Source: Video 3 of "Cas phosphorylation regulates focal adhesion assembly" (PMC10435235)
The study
The authors film cultured human cells attaching to and migrating on extracellular matrix, and test what the signalling adaptor protein Cas (p130Cas/BCAR1) does in focal adhesions, the integrin-based structures that link cells to the matrix.

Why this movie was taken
It illustrates the automated tracking used to measure cluster dynamics without hand selection. An MCF10A human mammary epithelial cell is filmed by TIRF microscopy (only the zone next to the glass is seen) while spreading on collagen. Left, "raw": Cas tagged with mScarlet at its own gene (magenta) and YFP-vinculin, a focal adhesion protein (green); overlap looks white. Right, "tracked ROIs": regions of at least 20 pixels (0.5 µm²) where either or both signals exceed threshold in three consecutive frames. Here colour means the time a region was first detected, cyan (early) to magenta (late), not the protein. Images 20 s apart; no clock or scale bar is visible in the frames supplied. The file appears to contain repeated frames.

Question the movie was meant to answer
Where and when do Cas and vinculin clusters appear during spreading, and how do they change over time?

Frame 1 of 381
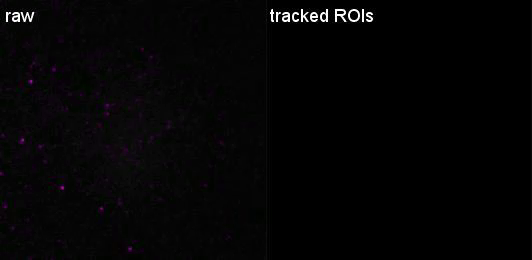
An MCF10A epithelial cell meeting collagen uses integrins, chiefly α2β1 in other work, to grip the matrix. Bound integrins cluster, and their cytoplasmic tails recruit talin, kindlin and signalling proteins. Vinculin binds talin and actin, particularly once tension has opened talin, so it reports the mechanical link. Cas carries no enzyme activity. It is a scaffold that Src-family kinases phosphorylate, letting it bind Crk and, through DOCK180, activate Rac and actin-driven protrusion. Because Cas-mScarlet is made from its own gene, its signal should follow natural Cas levels. The experiment asks where each protein gathers as the cell spreads, and whether one arrives before the other.

At this moment the cell has no recognisable adhesions. Even after brightening, there is only a weak central haze, probably the underside of a rounded cell just reaching the TIRF zone, with no clear spread edge. Small specks, mostly in the Cas channel, lie well beyond that haze, so many are probably background on the glass rather than Cas clusters. Vinculin forms no distinct patches. The tracker marks nothing, which fits a cell that has not yet built adhesions, although its size and three-frame persistence rules could miss tiny or short-lived ones.

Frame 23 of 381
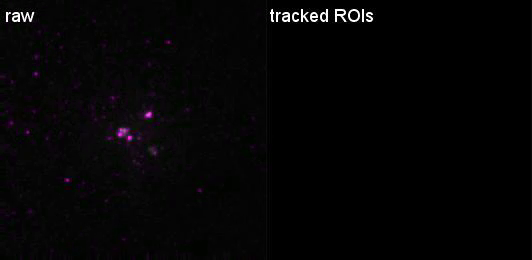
The cell is making its first discrete contacts with the collagen, and both Cas and vinculin gather there. A faint, diffuse patch appears first under the cell, then becomes compact and much brighter. Two more foci strengthen beside it, making a small central group with no spread edge around it.

Probably, bound integrins at these touch points are clustering and recruiting adaptors. The downward-bulging membrane may also simply bring cytoplasm into the TIRF zone, which could explain the early diffuse patch, but less easily the compact foci.

The order of arrival is unresolved: the first patch looks neutral to vinculin-tinted before its Cas signal grows, whereas the upper focus is Cas-rich from early on. The tracker still marks nothing, so these foci have not met its combined intensity, size and persistence criteria. A few Cas-channel specks outside the cell recur in the same place, but most come and go between images, so they look like material on or near the glass rather than lasting contacts of this cell.

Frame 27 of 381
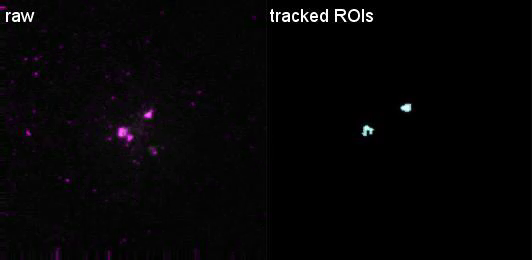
The cell is holding on to its first contacts, and at least two now contain enough Cas, vinculin or both, for long enough, to count as clusters. The tracker marks regions that match the central and upper foci by their arrangement, both in the earliest-detected colour. Each has therefore reached at least 0.5 µm² and persisted through three images, which argues against a passing membrane touch. All three foci also keep their positions, as expected of integrins anchored to immobile collagen.

Cas tint now dominates the two marked foci, where the central one looked paler before. Probably Cas is accumulating faster than vinculin, as expected if integrin signalling builds before strong actin coupling. Differences in probe brightness or display could also produce this, and a region can qualify on either signal, so detection does not settle the order. The lower focus, dimmer and more mixed, remains unmarked. No spread edge is visible yet.

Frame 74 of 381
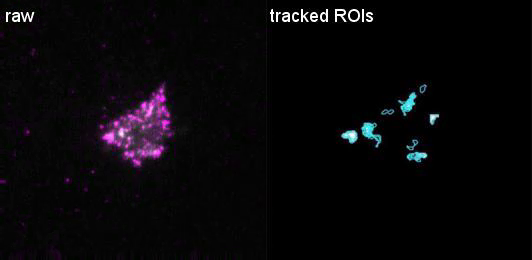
The cell has moved from touching the collagen at three points to spreading over it. The original foci enlarge first. New puncta then bridge the gap between the central and upper foci and later line the remaining sides, giving the cell a recognisable, roughly triangular edge. Faint signal between the clusters suggests that the membrane there now also lies close to the glass. Probably, integrin signalling is driving actin protrusion, which brings fresh integrins onto collagen; Cas–Crk–Rac signalling could contribute.

The clusters also show an age pattern. The central focus stays put and gains a white, vinculin-rich core, while a newer, Cas-rich cluster forms outward of it, at the cell's tip. The upper focus also gains a pale streak pointing toward its corner, perhaps aligned with actin under tension. This strengthens the case for Cas accumulating before vinculin, although unequal probe brightness could still hide early vinculin. The tracker adds the lower focus, then several outer clusters, but leaves many smaller puncta unmarked.

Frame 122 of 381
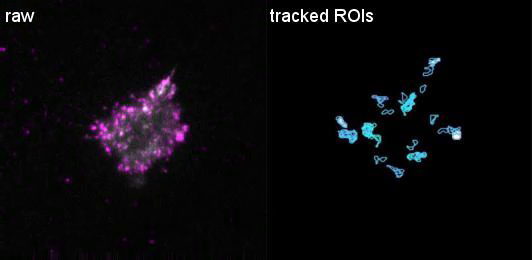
The cell keeps spreading by adding adhesions at its edge while older ones age behind it. The upper corner lengthens into a narrow protrusion with a fine, filopodium-like tip. On the opposite flank and along the lower edge, faint haze appears before Cas-rich clusters fill nearby sites, so membrane probably advances first and integrins engage beneath it. Thin spikes now also project from the tip beside the central focus.

Behind the new rim, the older adhesions take different paths. The upper protrusion gains both proteins, and the upper focus condenses into a white spot as its vinculin about doubles while Cas rises only slightly; both fit maturation under tension. The lower band pales because Cas falls by about a third while vinculin stays level. The central focus shrinks without moving and loses both proteins, vinculin at least as steeply as Cas, which looks like disassembly rather than a handover from Cas to vinculin. Bleaching alone fits poorly, because new rim clusters stay strongly Cas-tinted.

The tracker dates outer regions later than inner ones, supporting outward growth. Its outlines appear to accumulate, remaining over the faded lower band, so an outline alone does not show that a cluster survives.

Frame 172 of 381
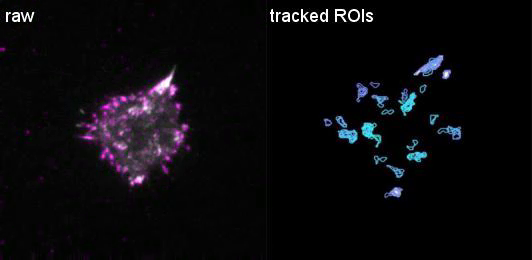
The cell now runs the whole adhesion sequence at its lower edge. The membrane haze seen there earlier fills with Cas-rich clusters, the tracker then registers a region, and the cluster turns paler as vinculin joins: Cas levels off while vinculin goes on rising. This one site supports membrane first, Cas next and vinculin later, though dim early vinculin could still be missed.

The upper protrusion stops lengthening, and its separate clusters merge into a bright white wedge. Probably actomyosin pulling along this corner opens talin and strengthens vinculin binding. White here means Cas remains abundant, so maturation does not require Cas to leave.

Elsewhere the cell rounds out its upper flank with a row of Cas-rich puncta, leaving a paler band behind, while Cas-rich streaks project from the opposite tip. Pale, slightly vinculin-tinted specks just beyond that tip, perhaps filopodial contacts, do not clearly fit a Cas-first order. The large cluster on the far flank pales because it gains vinculin while losing only some of its Cas, so it is changing composition rather than simply disassembling.

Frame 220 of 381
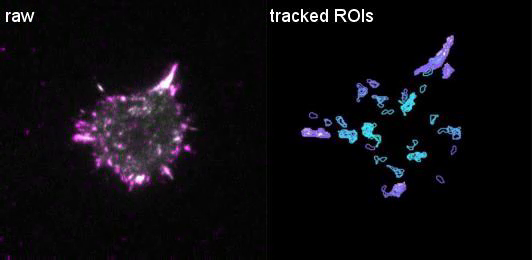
The cell widens again while also building adhesions along thin protrusions it has already extended. Its footprint grows by roughly a quarter in under four minutes, mostly as the lower body fills out from a point into a broad, rounded base. The upper protrusion's tip hardly advances, but its fine, vinculin-tinted end fills with Cas while its base stays white, and the tracked region lengthens with it. Beside the opposite tip, pale specks likewise give way to Cas-rich signal. Faint vinculin tint before Cas may be soluble YFP-vinculin inside thin membrane, though early vinculin recruitment remains possible.

A contact beyond the upper flank, perhaps at a filopodium's end, is another exception to Cas-first: it starts faint and pale, briefly gains some Cas tint and turns white within a few images, yet stays unmarked by the tracker. The order holds better on the lower flank, where a Cas-rich streak pales and is registered late, and at the opposite tip, where the large spike thickens and gains pale spots. These radial shapes suggest adhesions growing along pulling actin bundles.

Behind the rim, the older pale band dims, consistent with adhesion disassembly, while its outlines persist. The upper flank straightens because its shoulder below the new contact spreads outward; its middle stays where it was, so no inward pull is visible.

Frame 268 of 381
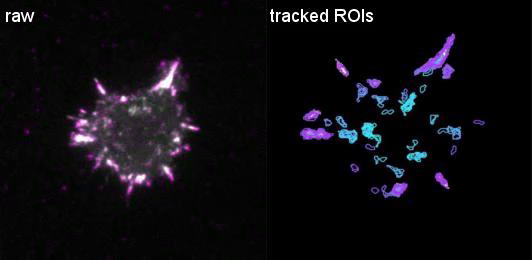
The cell is now consolidating its grip: spreading slows, and the rim keeps about the same number of contacts, but more of them are large, long and radial. The contact beyond the upper flank lengthens into a streak that the tracker finally registers. Its outer end begins pale, with Cas and vinculin about equal, and the stretch between that end and the white core then turns Cas-rich. Cas therefore seems to fill in behind an advancing tip, perhaps as new integrins engage there. The Cas-rich cluster at the tip opposite the upper protrusion turns largely white without moving, strengthening the Cas-first, vinculin-later order; a new lower-edge spike is still mostly Cas-tinted.

The upper flank now looks concave because the anchors at its two corners extend outward while the edge between them holds its place. A cortex under tension would keep such a shape, but no retraction shows it. The upper protrusion keeps its white wedge, but faint haze with Cas-rich specks broadens its tip, perhaps from local membrane protrusion.

Persistent regions gain later-coloured outlines over their earlier ones, so the latest colour does not date a contact's birth. Some new regions keep a single outline although nearby raw signal persists, so this need not mean disassembly.

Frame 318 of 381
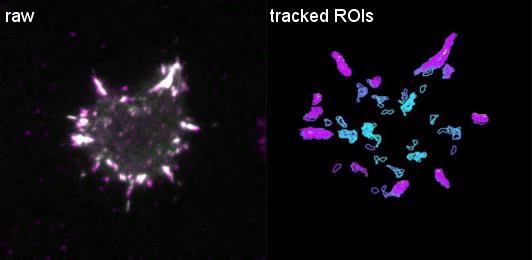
The cell now spreads only slowly and is maturing the adhesions it already has. Its outline changes little, and the upper flank stays concave between its anchored corners, so contractile tension may continue. Most radial contacts around the rim turn whiter because vinculin rises while Cas holds or still increases, consistent with vinculin catching up as actin coupling strengthens. That gain in vinculin, rather than mScarlet bleaching, explains most of the fading Cas tint, although the brightest cores are near the display limit. Beside the upper protrusion's wedge, Cas-rich specks grow into a white contact.

The streak beyond the upper flank keeps growing. Its inner part is white, and its formerly pale outer part becomes Cas-rich, with a fainter pale tip ahead of it; the tracker adds outlines there. This suggests Cas builds up where new integrins engage, behind the leading tip. The streak on the flank opposite the Cas-rich tip also whitens, and its single outline becomes a persistent region.

A thin spike lengthens from the lower edge with a pale end beyond its Cas-tinted shaft, again not clearly Cas-first. The inner regions gain no new outlines, so adhesion remains at the periphery.

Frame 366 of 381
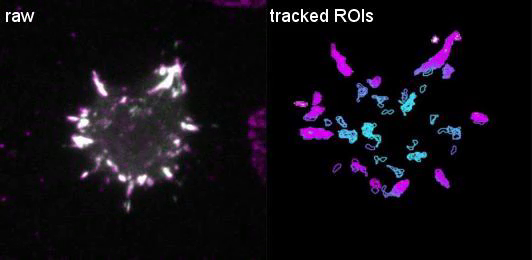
The cell holds its spread shape and adds adhesion at a few peripheral sites. Beside the upper protrusion's wedge, a small contact brightens further and the tracker finally registers it, while the streak beyond the upper flank lengthens slightly outward. The upper flank stays concave between these two anchors, so actomyosin tension probably still favours vinculin binding there. A lower-edge cluster also becomes a persistent region.

A thin spike near the Cas-rich tip, almost white before, gains Cas faster than vinculin again along its outer part as it grows, and is then registered. A separate contact off the lower flank departs more clearly from Cas-first: it stays pale with Cas and vinculin nearly equal, then brightens, Cas pulling ahead only at the end, and is still unmarked. Vinculin-containing membrane reaching such thin sites first, or joint arrival, could explain it.

Cas-only patches enter from the field's edges, probably neighbouring cells spreading with little YFP-vinculin. Such cells would look Cas-rich whatever their adhesion stage, so tint can be compared over time only within one cell. Inner regions gain no new outlines, so active adhesion remains peripheral.

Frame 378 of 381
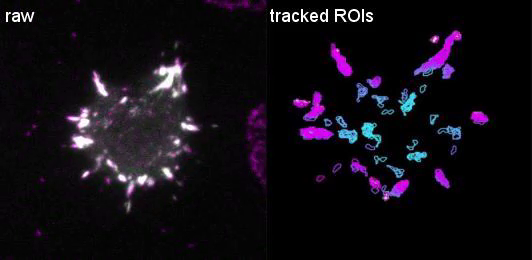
The cell holds its grip over this short interval: its rim, the inward-bowed upper flank and the main radial adhesions barely change. That stability suggests adhesion assembly and loss are nearly balanced at most peripheral sites, with actomyosin tension probably keeping vinculin engaged alongside Cas.

The news is at thin contacts beyond the lower edge. The small, already white contact off the lower flank is now registered, after staying unmarked earlier, and the Cas-tinted shaft of the lower spike follows. Neither looks newly built in the raw signal, so they probably just crossed the size, intensity and persistence limits. Late outlines here date detection, not the first arrival of either protein.

The contact beside the upper wedge drops to a single outline and is then marked again, while its raw signal persists. This supports the view that such outlines reflect threshold crossing rather than disassembly. Inner regions still gain nothing.

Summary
Integrins gripping collagen cluster and recruit Cas, a signalling scaffold, and vinculin, which strengthens the actin link under tension. The file holds about 89 distinct images, each repeated four or five times, so at 20 s per image it spans roughly 29 min and 13 frames are about one minute.

At frame 1 the cell shows only haze. By 23 (1.7 min) it has made three compact contacts, and by 27 two are tracked. By 74 (5.7 min) it has spread into a triangle lined with Cas-rich puncta. Through 122–220 (9–17 min) it widens by adding Cas-rich clusters at its edge, while older inner adhesions pale and dim and the upper protrusion becomes a white wedge. From 220 to 268 (21 min) spreading slows and rim contacts become larger, longer and radial without becoming fewer. The upper flank becomes concave as anchors at both ends extend outward. By 318 (25 min) most peripheral adhesions contain abundant Cas and vinculin; they change little through 378, with only slow further spreading.

Probably, early integrin signalling supports protrusion, then contractility reinforces peripheral adhesions. The movie shows protein position, not Cas phosphorylation, Rac activity or force.

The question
Largely answered. Where is clear: clusters start centrally (23–27), then form at the advancing edge (74–220) and finally persist as peripheral radial adhesions (268–378), while inner ones fade.

Cas usually leads vinculin. At bright sites, Cas reaches half of its own maximum a median of 1.7 min before vinculin does, and leads at more than nine in ten positions sampled. The lead is about 0.7 min at the first contacts and 2 min or more at most edge sites. Measured against each protein's own maximum, it cannot come from unequal probe brightness, and total Cas keeps rising, so bleaching does not create it. Clipping of the brightest Cas could lengthen it, but it also appears at a quarter of maximum. Another cell of the same line, in Video 1, shows the same order with a shorter lead, about 0.5 min. Dim vinculin may still arrive unseen, and some thin contacts start with both proteins about equal. Tracking accepts either protein and keeps old outlines, so it dates detection, not each protein's arrival or loss.

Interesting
1. Thin contacts beyond the edge look pale or vinculin-tinted before gaining Cas (172–220, 318–366). Filopodial adhesions may assemble differently; in myosin-X-induced filopodia, a Cas–Crk module and vinculin are both found (PMC6345628). Thin membrane may instead contain soluble YFP-vinculin. Low confidence. Test with a membrane marker, soluble YFP, swapped tags and separate intensity traces.

2. The streak beyond the upper flank grows in an ordered way: a pale tip leads, Cas builds up behind it, and vinculin then whitens the older part (220–318). Cas may accumulate where integrins newly engage, while vinculin follows where actin pulls. Moderate confidence in the pattern, low in the cause. Test with line profiles, photobleaching recovery, an active-integrin marker and a vinculin tension sensor.

3. The upper flank becomes concave between two growing anchors without an obvious retreat of its middle (220–378). Tension along the edge may hold it back while the anchors advance, or protrusion may simply be confined to the anchors. Low confidence. Test with traction-force imaging, reversible myosin inhibition or laser cutting of the edge, asking whether the flank relaxes and the anchors lose vinculin before Cas.

